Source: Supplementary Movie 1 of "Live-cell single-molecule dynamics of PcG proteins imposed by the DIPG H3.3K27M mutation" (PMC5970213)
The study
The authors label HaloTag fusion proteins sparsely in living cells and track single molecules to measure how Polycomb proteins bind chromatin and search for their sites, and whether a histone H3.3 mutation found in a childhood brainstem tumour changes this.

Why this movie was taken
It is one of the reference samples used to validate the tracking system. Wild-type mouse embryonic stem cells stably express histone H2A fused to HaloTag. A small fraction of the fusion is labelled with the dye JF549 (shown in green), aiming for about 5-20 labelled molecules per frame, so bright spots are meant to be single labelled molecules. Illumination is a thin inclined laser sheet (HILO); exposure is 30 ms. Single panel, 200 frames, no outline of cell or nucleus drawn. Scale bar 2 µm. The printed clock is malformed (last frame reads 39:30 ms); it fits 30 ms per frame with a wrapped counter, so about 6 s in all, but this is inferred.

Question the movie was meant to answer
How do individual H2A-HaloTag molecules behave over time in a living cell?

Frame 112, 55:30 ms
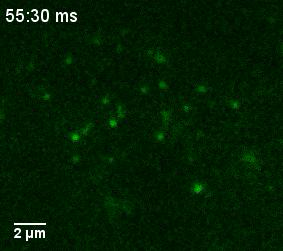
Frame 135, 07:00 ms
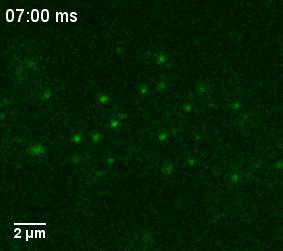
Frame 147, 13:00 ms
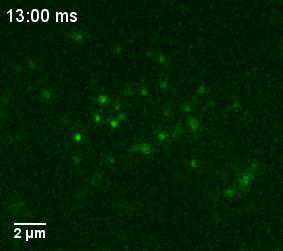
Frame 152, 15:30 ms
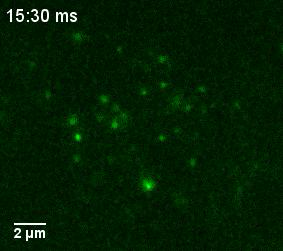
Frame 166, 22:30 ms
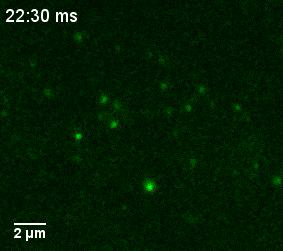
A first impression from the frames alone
The shuttling H2A, the dimming remnant and the late bright middle member may be one histone that migrates about 1.6 µm over 3.3 s. The notes treat these as separate episodes. In the close-ups the positions join up. The intermediate copy appears at frame 91 and goes back near its first site by frame 135. It has returned upward by frames 137-148 and dims at that place in frames 152-177. A signal then brightens about 0.3-0.4 µm further on in frames 182-200. Net travel is roughly 1.6 µm, mostly in one direction, with one large return. That is far more than the 0.1-0.3 µm of nearby residents and far less than free H2A would cover. If it is one molecule, H2A can spend seconds in a loosely held state that ends in a firmer hold, as in hopping between chromatin contacts, chaperone-bound scanning or riding a very mobile locus. The weak links are the frame 131-137 return and the dim stretch at frames 148-182, where a second copy could take over.

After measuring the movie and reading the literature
A histone that wanders slowly for two seconds
In one cell, 2 labelled histones wandered more than a micrometre instead of sitting still on chromatin, one for about 1.8 seconds, but the bright spot in the movie's last 0.7 seconds cannot be shown to be that same molecule.

Most labelled H2A here sits still, as a chromatin-bound histone should, while a few copies streak past as free protein. The first reader proposed that three episodes of one odd spot are a single histone migrating 1.6 µm.

What fails comes first. The last episode cannot be joined to the others. At frame 151 the spot loses more than half its light in one frame, then fades almost to nothing; diffuse light crosses the area in 168 and 170; at 178 a spot appears 0.3 µm away. My linker made one false chain elsewhere by the same route, a fading resident followed by a hop to a neighbour. I give one molecule to the end 30%. Nor is the travel directional: spread grows in proportion to time, and a random walk goes this far about one time in five. Frame 167 is a misplaced copy of frame 194, clock included, and fakes an early arrival.

What holds is frames 91-150, about 1.8 s. A spot is found in 58 of 60 frames with a 7-pixel gate. Tighter gates break or thin the chain (42-50 positions), because six links are 4-7 pixels long. With frame order shuffled, none of 1000 chains lasted as long. In frames 132-137 the spot goes down and comes back, and the two ends are never lit together. Its spread over 0.3 s is 20-50 times that of two bound neighbours. The weakest part is 108-127, where a separate dim histone lies alongside. I put one molecule over this stretch at 80%.

Among 447 isolated starts, four long chains spread over a micrometre: this one, one at frames 23-44, a quick landing and a false link. The frame 23-44 molecule moves 1.54 µm in 0.6 s. It appears to settle at (113,123), empty in 39 of 39 earlier frames and occupied in 156 of 156 later ones, though frames 41-43 are ambiguous. So two molecules in one cell wander; one seems to stop.

The cause is untested. Brief chromatin contacts between short flights, chaperone-bound movement and a mobile locus all lack a marker. Similar tracks of at least 20 frames occur in three of four movies of other proteins, so the motion is not special to H2A.

The paper fits H2A with bound and free populations only and plots pooled displacements, no H2A track. Compact exploration of H2B and switching of single H2B molecules are published. What remains is a small further case of a known kind.

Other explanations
1. Another copy supplies the bright spot of 178-200. For: signal 22-42 or undetected in 171-177, 293 nm jump, diffuse light in 168 and 170, final amplitude 130-193; 1 known false chain by the same route. Against: no coexistence of old and new sites (site amplitudes -12 and -1); new stable spots are rare (0.6% within 0.45 µm in 5 frames nucleus-wide; the local density is 5.5 times higher but counts pieces of this track). About 60%.
2. Handover inside 91-150, at 108-109 or 126-127 beside the dim neighbour. For: 277 nm step with brightness halved; chain depends on gate. Against: both spots fitted through 124, one in 125-131 near the mover. About 15%.
3. Mobile chromatin locus. Against: steps up to 0.42 µm, neighbours within 1-2 µm stay put. About 7%, no DNA marker.
4. Dim stretch 151-177 is defocus. For: width 2.6-2.8 px against 2.2-2.3 px sharp. Against: one-frame drop; bleaching of one of two dyes is as likely. Not settled.
5. Drift or splicing: block shifts up to about 1.6 px; misplaced frame removed. Excluded for 91-150.

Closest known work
PMC10575952 (opened by passages), nearest in mechanism: H2B shows compact exploration and transient trapping at 100-300 nm; p53 reaches the bound state mostly from slow diffusion. Differs: slow-to-bound shown for p53, not H2A.
PMC10954219 (opened by passages), nearest in kind: single H2B molecules switch between two low-mobility states over seconds, with sparse higher-mobility states. Differs: H2B MSD about 0.013 µm² at 0.6 s against about 0.2 µm² at 0.3 s here.
PMC8352589 (opened by passages): yeast Halo-H2B in two well-separated states, transitioning tracks also plotted. Differs: yeast, no long single episode.
PMC10643137 (opened by passages): rare fast state of chromatin-bound molecules and enhancers in ES cells; same kind as the mobile-locus rival.
PMC5809147 (opened by passages): Spot-On, the fitting method; models no state switching.
LEFT AS NEW: only that 2 H2A molecules in one published ES-cell movie wander over 1 µm for 0.6 and 1.8 s, a class the paper's two-state H2A fit omits.

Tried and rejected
Frame 167 as early arrival at the end site: it is a copy of 194. Directed migration: rejected. Coexisting signals at linked sites: none in 132-137 or at S5/S6 in 151-193. Intensity as a fingerprint: unusable, neighbours blend and resident U itself changes about two-fold. Two further long spread-out chains as extra cases: rejected, one false link and one quick landing. Rate comparison across movies: rejected, label densities differ about fourfold.

